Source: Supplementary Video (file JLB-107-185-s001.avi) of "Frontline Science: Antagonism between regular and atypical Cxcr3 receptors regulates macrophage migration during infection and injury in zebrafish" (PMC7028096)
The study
The authors use zebrafish larvae to ask what two related chemokine receptors, Cxcr3.2 and Cxcr3.3, both expressed on macrophages, do in responses to mycobacterial infection and injury. They compare wild-type, cxcr3.2 mutant and cxcr3.3 mutant larvae.

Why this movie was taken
It most likely belongs to the tail-amputation series, in which the caudal fin of an anaesthetised 3-day-old larva is cut and macrophages are filmed for tracking. Which of the three genotypes is shown is not labelled, and an uncut larva cannot be fully excluded. Macrophages carry mpeg1:mCherry-F, displayed here in a black-orange-white colour scale, presumably brighter for stronger signal. Single panel; maximum projections, 20x objective. The methods give one image every 60 s for 1.5 h after amputation (every 2 min for 3 h in uncut larvae); this file has 48 frames, so its exact interval is unsure. No clock, scale bar or marked cut site.

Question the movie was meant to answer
How do macrophages move, where do they go, how fast, and what shapes do they take over time?

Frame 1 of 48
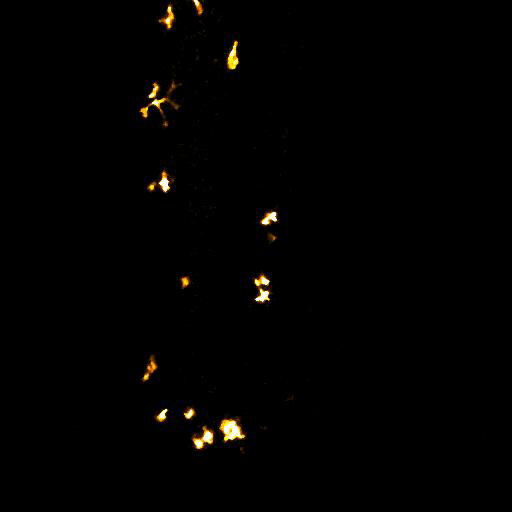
Macrophages in the tail of a living zebrafish larva are the system here. At three days these innate phagocytes patrol the tissue by extending actin-driven protrusions and hauling the cell body after them. In other wounded larvae, macrophages crawl toward the cut over minutes to hours. The guiding cues are only partly known: one fin-cut study found that recruitment needed intracellular calcium release, while reactive oxygen mattered for macrophage activation rather than recruitment (PMC8032883). Earlier work found that losing Cxcr3.2 weakens recruitment to bacterial infection but not to chemically injured hair cells (PMC4348563), so a role at a cut cannot be assumed. The experiment asks how the two Cxcr3 receptors shape this migration, though this animal's genotype is unknown.

mpeg1 drives a membrane-targeted mCherry, so the reporter outlines thin processes as well as cell bodies. Perhaps fifteen macrophages are visible, in mixed states. One extends several slender branches, as a cell probing its surroundings would; another is drawn out into a tapered body, suggesting but not proving polarised migration; many others are compact or stubby. Most are scattered, but several gather near one end of the field, including a large, bright mass that may be more than one cell overlapping in projection. That group could be early recruits at a wound or simply residents, since no cut edge is visible. One frame cannot show speed or direction.

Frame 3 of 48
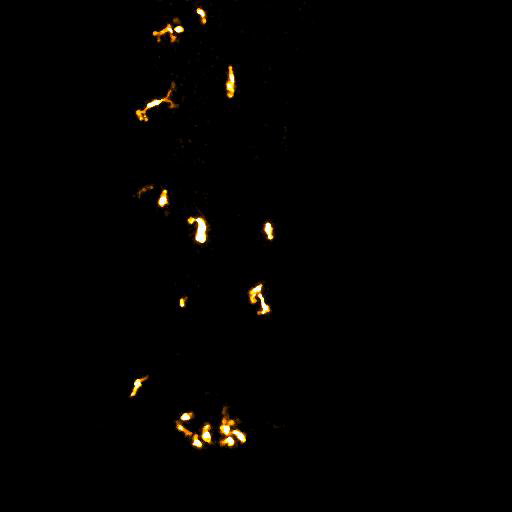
Much of the macrophage population is now crawling the same way, toward the group at one end of the field. The tapered cell advances about its own length, blunt end first with the narrow end trailing, which supports the earlier guess that it was polarised. Several others take shorter steps in that direction. A small macrophage just outside the group closes on it and apparently joins its margin, so recruitment into the group is already under way. The other gathered cells and the branched cell's body stay roughly in place, so whole-fish drift is unlikely to explain this. A shared attractant, probably from a wound at that end, would fit, but two intervals cannot establish chemotaxis.

The branched macrophage pulls in side processes and stretches along one axis without travelling, as if reorganising its actin between probing and moving. In the group, the large mass loosens into several lobes, favouring overlapping cells. A bright, elongated macrophage appears mid-tail with no visible approach; it may have entered the imaged depth or arrived by blood flow.

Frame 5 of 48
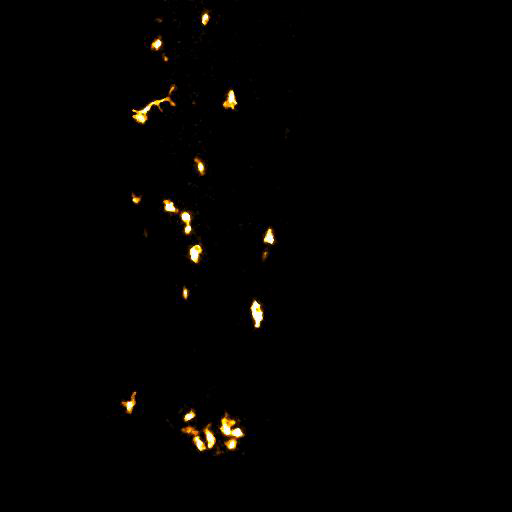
The macrophages keep advancing toward the gathered group, now alternating between stretching and contracting. The tapered cell moves on again but shortens and broadens in front, as if its rear were catching up with a spreading lamellipodium. The bright mid-tail cell also advances and rounds up around a dim pocket, perhaps a vacuole or just a fold. The branched macrophage shifts its bulk from mid-process into one end, leaving a long forked process behind; this looks like the start of body translocation after probing.

Farther along, an irregular macrophage separates into two parts, then becomes one compact body slightly ahead; this could be one cell contracting across a thin bridge or two overlapping. Two more macrophages appear mid-tail without a visible approach, one dumbbell-shaped, as when squeezing through a gap. Their alignment with the earlier newcomer hints at a shared route, perhaps from a vessel or deeper tissue. The gathered cells reshape but stay put, consistent with retention there.

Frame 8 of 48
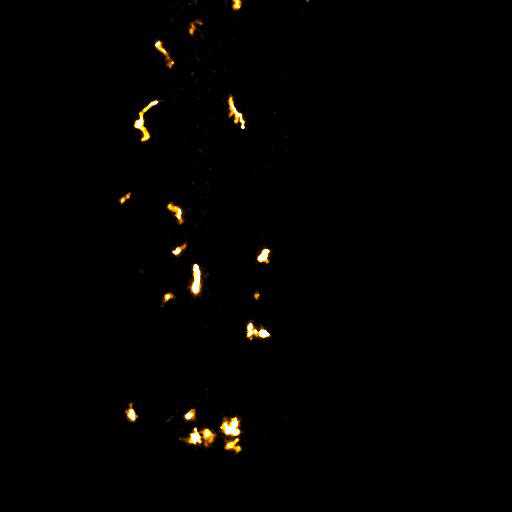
The macrophages keep moving toward the gathered group, and several now show how they choose a front. One mid-tail cell bends into an arch with two arms pointing toward the group, then keeps only one, as if competing actin-driven pseudopods were resolved by retracting the loser. The branched macrophage pushes a new lobe toward the group while its long rear process loses its fork and shortens, supporting the earlier view that its body is translocating. Two neighbours likewise lengthen in that direction.

The large macrophage nearest the group opens and becomes two lobes joined by a thin bridge across its path; it may be forking around an obstacle, or be two cells separating. Two small cells drift sideways instead, so the directional bias is not universal.

One mid-tail cell vanishes between frames and another appears only briefly, beside a cell that then looks longer; depth changes, flow or overlap make these identities uncertain. The gathered cells still only reshape, and another macrophage enters from the far edge.

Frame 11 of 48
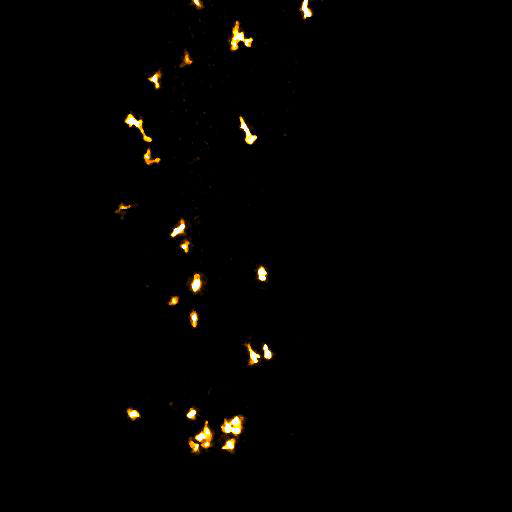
Macrophages keep streaming toward the gathered group, and several apparently single cells now come apart, so overlap or close contact explains some of the earlier shapes. The bright mid-tail rod narrows at its front, stretches into a thin tip, then resolves into two bodies, the leading one well ahead. This supports the earlier suspicion that a second cell had joined it. Near the group, the two lobes lose their bridge and advance side by side, favouring two cells over one forking around an obstacle. A small, dim macrophage catches up from behind and merges with one of them in projection.

The branched macrophage withdraws its rear process, but its front lobe thins at the neck and separates while the main body stays behind. I therefore soften the earlier translocation reading: that lobe was probably another cell, though shedding of a fragment is possible.

More macrophages enter from the far edge; one advances, then spreads into branches, as if probing again. The gathered cells reshape in place, and none of the nearest travellers has reached them yet.

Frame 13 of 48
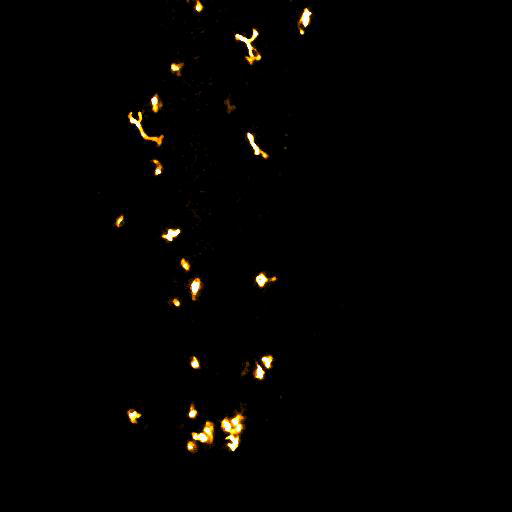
The macrophages keep heading for the gathered group, but in bursts rather than at a steady pace. The lead mid-tail cell covers roughly two body lengths in one interval, then slows and becomes more compact. The rounded cell behind it barely travels, extending only a narrow front, so close neighbours seem to move on independent cycles of protrusion and contraction despite a probable shared cue.

The lobe that left the branched macrophage stretches sideways, contracts and crawls on alone, which favours a separate cell over a shed fragment. The branched cell thins, forks at its rear and pushes a long new process forward, its body still largely anchored. A macrophage nearer the far edge advances while drawing out into slender branches, showing that probing and travel can coexist.

Another cell sends a knobbed process sideways, off the common direction. Beside the approaching pair, a dim patch separates, possibly the small macrophage that merged earlier. The gathered cells reshape in place; the pair edges closer without joining them.

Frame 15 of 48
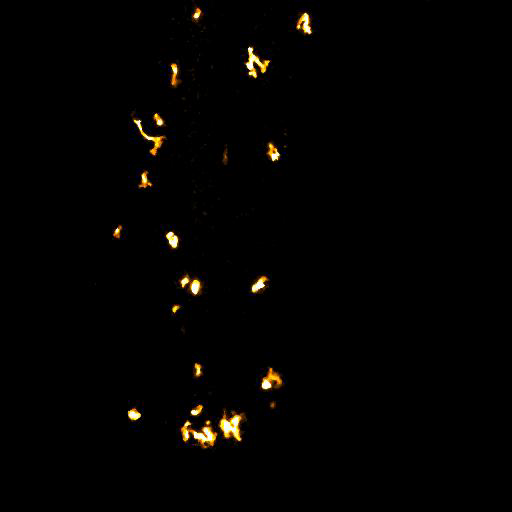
The macrophages keep moving toward the gathered group at clearly different speeds. A dim, slender cell runs down the midline, covering several times the distance of most others in two intervals if it is one cell; it is probably deeper or weakly expressing. Its narrow shape would suit a confined path, though no vessel is visible.

The branched macrophage withdraws one rear prong while its front thickens and turns toward the group. This strengthens the case for material being shifted forward, although the rear still seems to hold. Nearer the far edge, the other branched cell advances while remaking its arms, and the sideways rod pulls in its tail and becomes compact.

The knobbed sideways process is drawn back into its cell, so that probe did not become a turn. Mid-tail, a follower draws level with the nearly stationary rounded cell. A faint patch appears to overtake the approaching pair, supporting a separate small macrophage. The gathered cells still reshape in place.

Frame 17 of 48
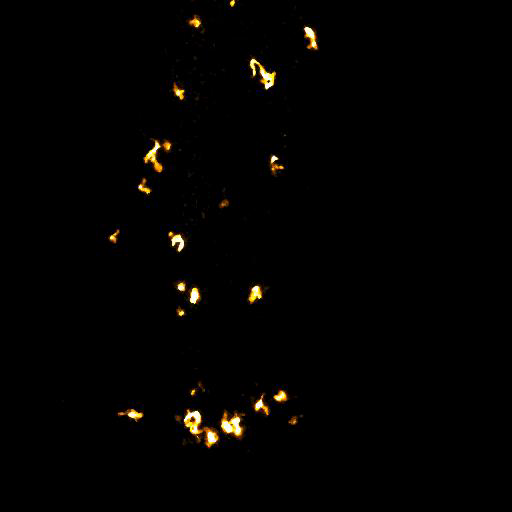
The macrophages' advance now delivers cells to the edge of the gathered group. The approaching pair pulls clearly apart into two bodies, confirming two cells; the leader draws out a thin tail beside the group. The lead mid-tail cell thins and dims into faint pieces just short of the group, probably by stretching or changing depth. A small macrophage at the group's margin merges with a neighbour in projection, forming a ring around a dark pocket. That could be a phagocytic cup or vacuole, but two curled, overlapping cells explain it equally well.

The branched macrophage finally frees its rear: its long process shortens and the body shifts forward, as expected when rear adhesions release and actomyosin contracts. A neighbour crawls past alongside. Nearer the far edge, the other branched cell becomes a two-armed fork, then thickens one arm into a body while the other thins into a hooked tail, another case of competing fronts being resolved.

The dim midline cell keeps its fast pace but rounds up, supporting a single cell and weakening my confined-path idea. The mid-tail cell bends into an arch yet hardly travels, and another macrophage enters from the far edge.

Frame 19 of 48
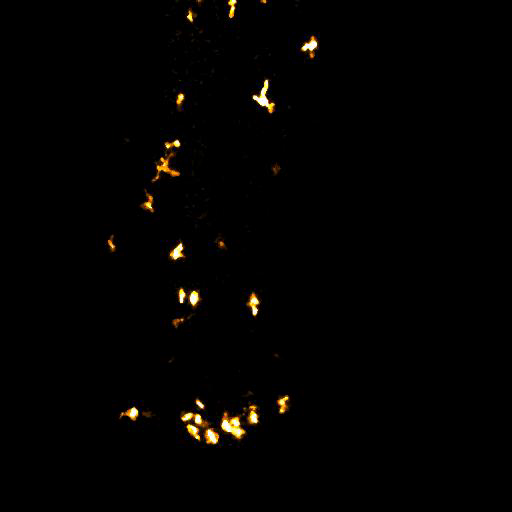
The macrophages keep travelling toward the gathered group, and two more now reach its edge. The leader of the approaching pair pulls in its thin tail and becomes compact against the group, as a polarised cell would on slowing near an attractant source, while its partner lags behind. On the other side, a bright cell appears where the lead mid-tail macrophage had faded and comes to the group's margin, so that cell has probably regathered and arrived. The ring at the margin breaks into several separate bodies that stay nearby, so overlapping cells now look likelier than a phagocytic cup.

Nearer the far edge, the fork-shaped cell first straightens its hooked tail and stretches forward, then draws both ends in around an advanced, three-armed body. Rear retraction thus accompanies renewed probing. The branched macrophage spreads again into thin, dimmer arms with little advance, so its rear release did not commit it to sustained travel.

The dim midline cell holds its fast, even pace, unlike its bursting neighbours. The mid-tail arch closes into a compact body and edges forward. A macrophage on the opposite flank from the branched cell fades, probably leaving the imaged depth, as more enter from the far edge.

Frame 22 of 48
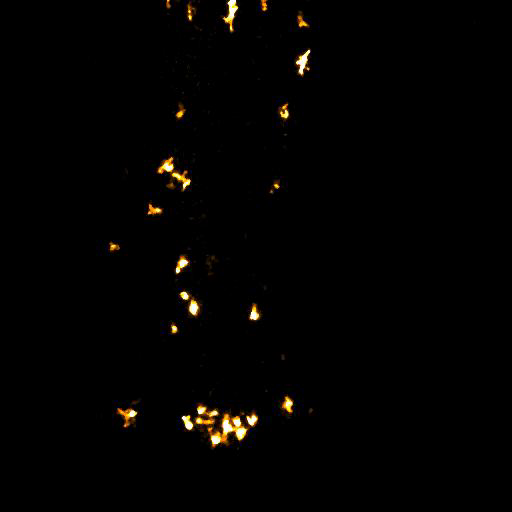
The macrophages keep advancing toward the gathered group, but several change shape more than they travel. The three-armed cell nearer the far edge straightens, briefly appears as two bodies, then becomes one dimmer, compact ring ahead and to the side of its start. A cell squeezing its contents through a narrow bridge would fit, though part of it may have left the imaged depth. Farther back, an entering macrophage extends a long, thin front and then thickens behind it, as in protrusion followed by body flow.

The branched macrophage's follower rounds up, touches it through thin processes, then separates as the branched cell shifts forward and sideways. This could be membrane contact or only overlap. A mid-tail cell stretches, then gathers its body at the front with a short tail.

The dim midline cell slows and fades, so its steady pace did not last. The mid-tail traveller that had come to the group's margin now blends in among the gathered cells, so the group is still gaining members, while the lagging partner stays just outside them.

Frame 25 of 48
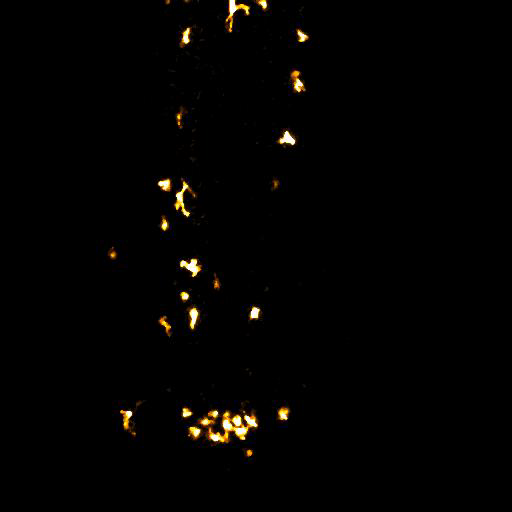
The macrophages keep moving toward the gathered group, with the clearest bursts near the far edge. The ring-shaped cell there stretches into two bodies joined by a dim bridge, then gathers into one bright, three-cornered body more than its own length ahead. Having done this twice, it is more likely a single cell pulling its contents across a thin neck. The macrophage behind it also advances, while a large cell at the field edge stays anchored and throws out a sideways arm, more like probing.

The branched macrophage and its follower part cleanly: the follower becomes compact, while the branched cell extends a long front toward the group over a thin, forked rear. A mid-tail cell spreads sideways into lobes with little travel, and the dim midline cell advances again, so its slowing was a pause.

The gathered cells loosen into more distinct bodies but remain together. One small macrophage appears on their far side, barely farther out than group members reached earlier. No macrophage has gone clearly past that line, as expected if the tissue ends there; this one's origin is unclear.

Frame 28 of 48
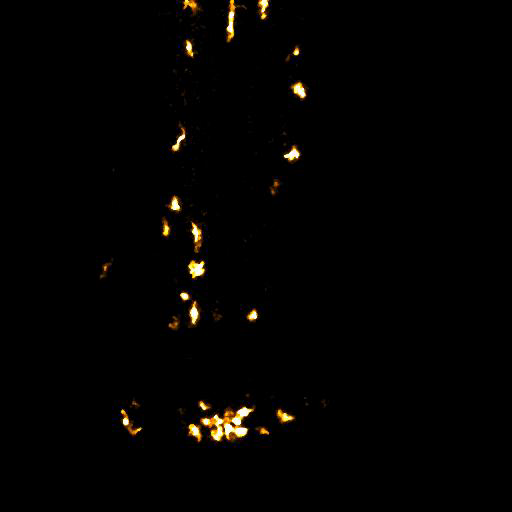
The macrophages keep advancing, and the branched cell now commits to travel. It drops its rear fork, thickens into a tapered body and moves about one body length toward the gathered group, ending with a dim front extension. Its follower first stretches toward it, then shifts its mass forward and shortens its tail, a clear protrusion-then-contraction cycle. A thin strand briefly spans the gap between them before they separate again; contact or a trailing process could explain it.

At the far edge, the large cell withdraws its sideways arm and becomes a straight rod pointing toward the group, so that probe resolved into one dominant front. A slender cell behind the branched pair advances with a knobbed leading end, brightening as it presumably enters the imaged depth.

Nearer the group, one compact macrophage on each flank now holds still at the same level along the tail, reshaping without advancing. The dim midline cell passes between them at roughly half its early pace and nearly fades out. The gathered cells remain together without a clear arrival; the small cell on their far side disappears, perhaps rejoining their margin.

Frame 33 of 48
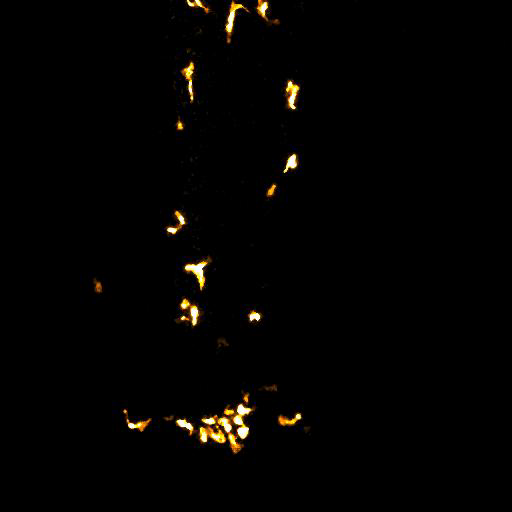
The macrophages now bunch up along the route as well as at its end, because followers keep advancing while cells ahead stall. The branched cell reaches the lobed mid-tail macrophage and the two become inseparable in projection; three arms then spread, the longest pointing toward the group. Which cell makes which arm is unclear. Its former neighbours close up on each other with little net progress, so moving cells may queue behind slower ones.

A new entrant from the far edge quickly joins another macrophage through a thin strand, by contact or overlap. The rod-shaped cell there throws its sideways arm out again, briefly bridging to a neighbour, so I retract the idea that one front had won for good. The slender knobbed cell pulls in its front and fades, its advance aborted or its depth changed.

The dim midline cell moves on a little, then halts short of the group, and the compact cells on both flanks still hold their level. A halt shared by three paths hints at something regional rather than crowding alone. At the group, a small marginal macrophage merges in while others spread outward, suggesting crowded cells still roam locally.

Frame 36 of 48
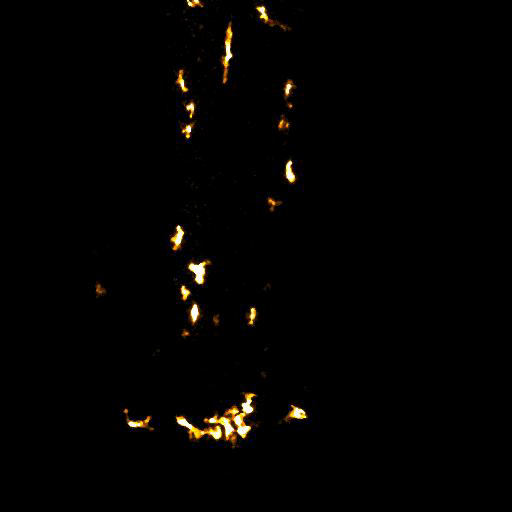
The macrophages at the rear resume travel while those nearer the group hold their places. The rod-shaped cell at the far edge withdraws its sideways arm, stretches into a long spindle and pulls its whole body clear of the edge, so it now translocates rather than merely probing. The joined pair beside it separates and its members advance in file. On the opposite flank a macrophage resolves into a bright body and a dimmer part well ahead, either two cells or one drawn across a fine neck.

The branched cell's two former neighbours, still distinct early in this interval, merge in projection and move up together as what looks like one compact body. The three-armed mass ahead pulls in its longest arm and thickens in place, its two cells still indistinguishable. A small macrophage beside the compact mid-tail cell leaves it and heads back trunkward toward that mass, against the common direction. A dim midline body also lies farther back, from a reversal or another cell.

At the group, a lateral macrophage bridges to its neighbours while another elongates back toward the trunk, so retention there looks dynamic, without a clear arrival.

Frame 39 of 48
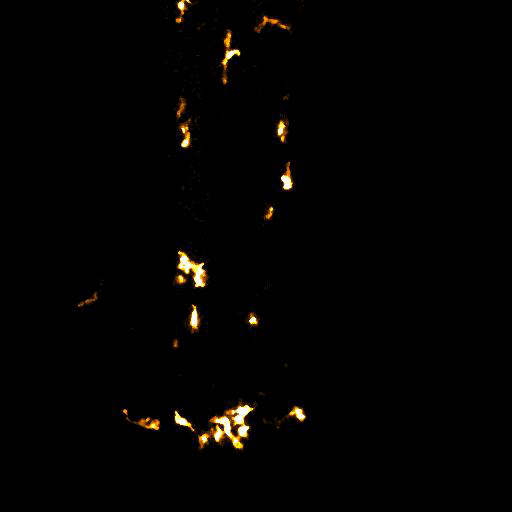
The macrophages are still bunching along the route, and one cell here gives a clear example of body transfer. On the flank opposite the branched cell, the rear body shrinks stepwise to almost nothing as the part ahead brightens and lengthens. This favours a single macrophage pulling its contents across a fine neck, although depth change in a second cell could mimic it.

The merged neighbours of the branched cell advance into the stalled three-armed mass, which opens into separate lobes, so about four macrophages probably now touch or overlap. The small macrophage moving trunkward comes to rest at the mass's edge, so cells gather there from both sides. The dim midline body keeps going trunkward at the pace it once came, then is lost beside the mass, which favours a real reversal. On the branched cell's flank, the two leading cells of the file join while the third closes up behind.

The spindle near the far edge hardly advances: its ends thin as bright membrane gathers in a new sideways arm. My earlier reading of committed translocation was therefore premature.

At the group, one elongated member separates and a trunkward one draws back in, while an outlying cell shifts its bulk toward the others along a thin tail, so membership there remains fluid.

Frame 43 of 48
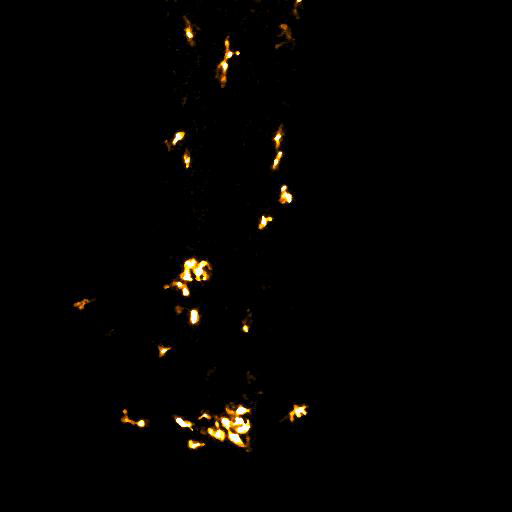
The macrophages stalled along the route keep reshaping in place, and none yet gets clear. The mass opens around a gap, splits into lobes and closes again. The small macrophage that came to its edge from the group side overlaps it, then reappears at its leading margin, reaching one arm sideways; a second small lobe lies with it. The tapered macrophage ahead briefly stretches a process back to the mass, then withdraws it and becomes compact. Such repeated contacts could mean that the cells hold one another, or only that they share a place.

On the opposite flank, the macrophage I read as one cell pulling itself across a neck lengthens and resolves into two comparably bright bodies, so two overlapping cells now look likelier. The macrophage ahead of them spreads a broad front, sprouts several lobes, then advances.

The joined file on the near flank separates, its leader moving on. At the far edge, the spindle shrinks its sideways arm to a knob as its bulk shifts forward with little travel, and a newcomer enters fully. One small member leaves the group sideways, so retention remains loose.

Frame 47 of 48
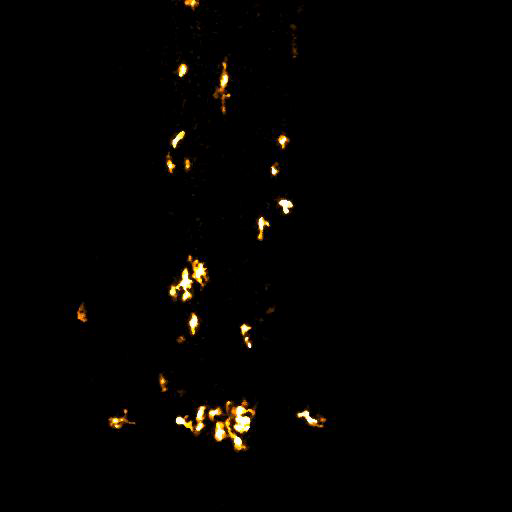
The macrophages keep advancing toward the group, while cells at its two sides now shift outward. One flanking cell moves its bulk to its outer end, leaving a thin tail toward the group and reversing its earlier inward shift; its counterpart draws in its inward tail and stretches away. The group itself stays spread across the tail axis, as cells patrolling along a cut margin might, though no margin is visible. One separated member rejoins it.

The far-edge spindle absorbs its side knob, straightens and slides its whole body forward before sprouting short new arms, so travel and probing alternate. The cell behind also advances and becomes compact. Nearer the group, one small macrophage that has got past the stalled cells crawls roughly two body lengths, while another pulls in its rear and pushes out a knobbed front.

Beside the stalled mass, the small marginal cell pulls in its arm and parts from it as a compact body. It then stays alongside without moving on and touches the mass again, so coming free of contact does not restore its travel. The opposite-flank pair links, then separates again, favouring two cells.

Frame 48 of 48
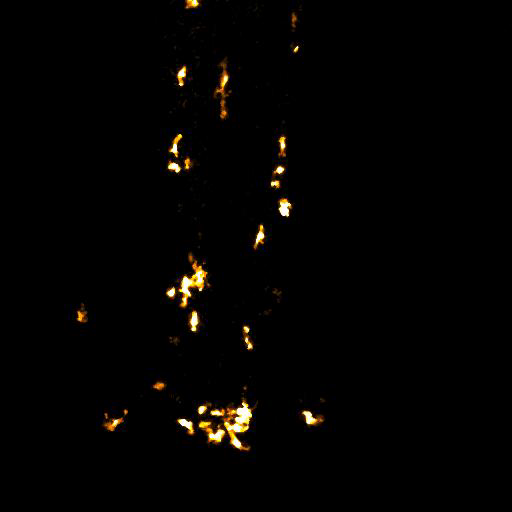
The macrophages end the movie still advancing in staggered cycles of protrusion and contraction, with no arrival at the group in this last interval. On the opposite flank, a tapered cell loses its side lobe and moves forward with a pointed front, while the one behind it draws its lobes into a compact body. Farther back, a small macrophage resolves into two beads, either two cells or one stretched across a neck. The compact cell beside the stalled mass parts from it once more, which confirms a separate cell, while the mass sends a process toward the group.

The flanking cell that was shifting outward withdraws its thin tail but raises two knobbed arms; its counterpart compacts with its bulk nearest the group. Their outward shift therefore looks like local probing rather than departure. Group members separate and reshape in place.

Overall, sustained travel toward one end and loose retention there fit wound recruitment, but cannot reveal genotype or which Cxcr3 receptor matters.

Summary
Macrophages in the larval tail extend actin-driven protrusions, choose a front and pull the body after it. Here they moved mainly toward one end of the field, as expected for recruitment to a wound, although no cut edge is visible. With 48 frames, the movie spans about 47 minutes at 60 s per frame or 94 minutes at 2 min; the latter would match the stated 1.5 h.

At frame 1, about fifteen macrophages were scattered, with several already gathered at that end. The common direction was clear by frames 3–11, while new cells kept entering from the far edge. A small cell apparently joined the group by frame 3, and two travellers reached it at frames 17–21. The area of the group's signal had risen by about a quarter by frame 22 and by about half by frames 46–48, relative to frames 2–10. From about frame 24, cells mid-tail lost most of their forward speed, and from frame 29 followers piled into a mass that persisted to the end. The group stayed in a band across the tail axis, with flanking cells probing on both sides. Its members shuffled with almost no net displacement, and some left and rejoined, so retention was loose.

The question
The movie answers this partly. Direction is clearest: outside the group, about 68% of frame-to-frame steps went toward it and 12% away. Steps averaged about a third of a cell length per frame, longer in frames 1–12 than later. Speed was uneven. A mid-tail cell covered about two body lengths between frames 11 and 12 while its neighbour barely moved; a dim midline cell ran fast (frames 12–20), slowed, halted near frame 31 and probably reversed (frames 35–38). Absolute speeds need the missing scale and interval. Shapes cycled through branched, forked, elongated and compact, with branching frequent during probing and stretching then contraction during travel (frames 17–28). Overlap in projection makes some tracks uncertain. Of the paper's two other movies, one shows a similar band of gathered cells with a weaker bias, and the other shows little directed travel. Because genotypes are unlabelled and each movie is one larva, this says nothing firm about either receptor.

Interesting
1. Macrophages stalled mid-tail (frames 24–48). Forward speed there fell by about four-fifths, against roughly a third farther back, and one compact cell on each flank held the same level along the tail. A mass of about four cells built up just behind, and one small macrophage even moved trunkward to its edge (frames 35–38). The shared level argues for something regional, such as a tissue boundary or fading cue, rather than crowding alone; elsewhere, macrophages starting within 200 µm of a tail cut moved more slowly than distant ones (PMC7917198). I am confident of the stall, not its cause. 3D imaging with tissue and cell-death markers, then ablating members of the mass, would test this.

2. Travellers kept to lanes along the two flanks, often in files (clearest in frames 36–48), suggesting shared routes along vessels, muscle boundaries or fin tissue. Confidence is moderate, since projection hides depth. Vessel and muscle reporters, with tracks compared between cut and uncut larvae, would show whether the routes are anatomical or wound-induced.

3. The far-edge macrophage repeatedly raised and withdrew a sideways arm, with stalls between advances (frames 25–47). Competing fronts may delay commitment where a gradient is weak. Confidence is moderate for the cycling and low for the cause. Imaging F-actin and PI3K activity at several distances from a cut, in all three genotypes, would test it.

